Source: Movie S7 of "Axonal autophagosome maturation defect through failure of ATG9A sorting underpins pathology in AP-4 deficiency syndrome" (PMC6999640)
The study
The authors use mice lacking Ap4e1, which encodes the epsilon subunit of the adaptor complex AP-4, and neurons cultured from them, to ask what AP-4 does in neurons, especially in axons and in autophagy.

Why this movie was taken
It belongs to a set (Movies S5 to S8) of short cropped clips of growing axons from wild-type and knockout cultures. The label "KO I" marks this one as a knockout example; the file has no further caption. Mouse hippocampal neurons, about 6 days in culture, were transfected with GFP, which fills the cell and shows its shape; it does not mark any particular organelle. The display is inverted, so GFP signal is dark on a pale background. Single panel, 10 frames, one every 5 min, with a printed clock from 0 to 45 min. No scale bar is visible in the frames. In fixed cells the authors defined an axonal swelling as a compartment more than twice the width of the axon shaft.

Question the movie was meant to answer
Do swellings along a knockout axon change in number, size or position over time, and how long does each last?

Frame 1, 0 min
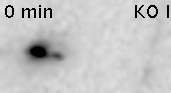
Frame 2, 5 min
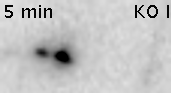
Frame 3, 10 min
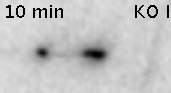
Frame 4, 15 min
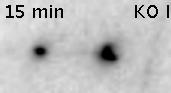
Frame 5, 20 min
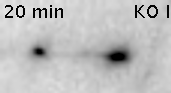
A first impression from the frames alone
The axon leaves a piece of its tip body behind, and that piece rounds up and persists instead of draining. Seen: at 0 min there is one large body with a short leading process. At 5 min the large body lies forward and a smaller body remains near the old site, joined by a faint neck. The remnant is pale and somewhat elongated at 5 min, then rounder and darker by 15 min, and it is still present at 45 min, so it lasts at least 40 min with its end unseen. It gains contrast after the split, whereas a remnant emptying into the shaft should fade. Context from my earlier summary, not visible here: wild-type sister clips also left small bodies, but those were gone within about 15 min. Inference: swellings on knockout axons may begin as ordinary growth-cone deposits that are not cleared, so the defect would lie in clearance and not in formation. Candidate causes of retention are stalled organelles, a local adhesion, or a cytoskeletal knot. A focus change could account for part of the early darkening.

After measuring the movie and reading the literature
Knockout axon leaves lasting swelling behind its tip
In one filmed nerve fibre lacking AP-4, the growing tip leaves a blob behind that lasts about four and a half hours before fading, while two examples in one normal fibre fade within minutes, and the original paper already shows this in a figure using this very clip.

What could not be tested comes first: whether genotype causes the difference, and what the remnant contains. The live clips show one axon of each genotype, and GFP marks no organelle.

Within that limit the event is real. A growing knockout axon tip pulls forward and leaves part of itself behind. One body at 0 min is two at 5 min; the leading body moves on about 90 pixels, while the remnant stays, rounds up by 10-15 min and does not drain. The reported gain in contrast is not supported: the remnant's signal partly follows the leading body, their ratio is flat to 35 min, and both are often clipped.

The long movies supply the ending. S7 and S8 are pixel crops of S4, and both wild-type clips are crops of S3. In S4 the remnant lasts about 255-270 min, shrinking unevenly and fading near 340 min. Under one automatic rule, 8 of 36 bodies behind the knockout tip last at least 60 min, against 0 of 24 in wild type. One of the eight is confounded by a crossing neurite.

The same count narrows the proposed explanation. Only 4 of the 8 long-lived bodies are first seen right behind the tip. One was there at the start, one appears far back beside an older swelling, and one begins faint and enlarges two- to threefold after the tip has moved on. Most short-lived bodies in the knockout vanish within 5 min, and the wild-type axon kept one body for about 25-30 min while its tip withdrew. The KO II deposit was also larger at birth than the wild-type ones. So slow clearance fits this deposit, but normal formation is not shown.

The source paper already reports the finding. Fig 6b prints this clip with the remnant arrowed and states that knockout swellings persist while wild-type ones disassemble rapidly; Fig 6a appears to mark this deposit's loss at 6 h. The authors propose impaired autophagic clearance of ER, with EM and partial ATG9A rescue in other cells. Fig S6A was not available.

The nearest other paper opened, PMC10156752, shows swellings forming just behind the growth cone in FIP200-deficient human neurons. PMC5940238 describes swellings in another Ap4e1 knockout mouse.

Left as new are a measured lifetime, a small count, the caution that four clips are two axons, and one swelling that grew late. None changes the paper's conclusion, so the score is low.

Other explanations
1. Formation and later growth as well as clearance are altered: about 50%, compatible with the best explanation. For: larger KO II deposit, later enlargement at x~400, one track born 264 px behind the tip. Against: one axon, clipped brightness, the last track may be a piece of the neighbouring swelling. 
2. Focus or display change causes the small 10-15 min darkening: about 70%; the ratio to the leading body is flat to 35 min. Under 3% as a cause of the persistence, which spans about 52-54 frames. 
3. Local adhesion, contact or early synapse holds the site: about 15%. For: almost fixed position. Against: ~25 px drift and no visible neurite at the site; no marker tests it. 
4. Axon-to-axon variation or selection of examples instead of genotype: about 20% for the live lifetime contrast. For: one axon per genotype. Against: fixed-cell counts of 7.2 against 1.5 swellings per neuron, n = 17 and 20 neurons, which measure number, not lifetime. 
5. Splicing or rescaling between S7 and S4: excluded (slope 1.000).

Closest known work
PMC6999640 (source; opened): nearest. Same clip, same wild-type contrast, same clearance reading. Left over: a measured ~255-270 min lifetime, a track count in the two long movies, and later enlargement of one swelling. 
PMC10156752 (opened in passages): FIP200 knockout human neurons, hourly time-lapse, swellings 'formed just behind the axonal growth cone', attributed to autophagy deficiency. Same kind of event, different gene, slower sampling. 
PMC5940238 (opened in passages): independent Ap4e1 knockout mouse with axonal swellings in cultured hippocampal neurons and less mobile LC3 bodies; no live birth of a swelling in the passages read. 
PMC9406316 (not opened, abstract opening only): mechanical effects on axon diameter; an untested rival.

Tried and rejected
Early brightening as biological gain: not supported. S5-S8 as four independent axons: rejected, exact crops of two movies. 'End unseen': resolved in S4. 'All wild-type bodies are gone within 15 min': narrowed, one lasted 25-30 min in a retracting stretch. 'Clearance only, formation normal': not established. First full-resolution matching script returned nothing, replaced by checks. Tracker readings after a swelling fades are noise and were not used.

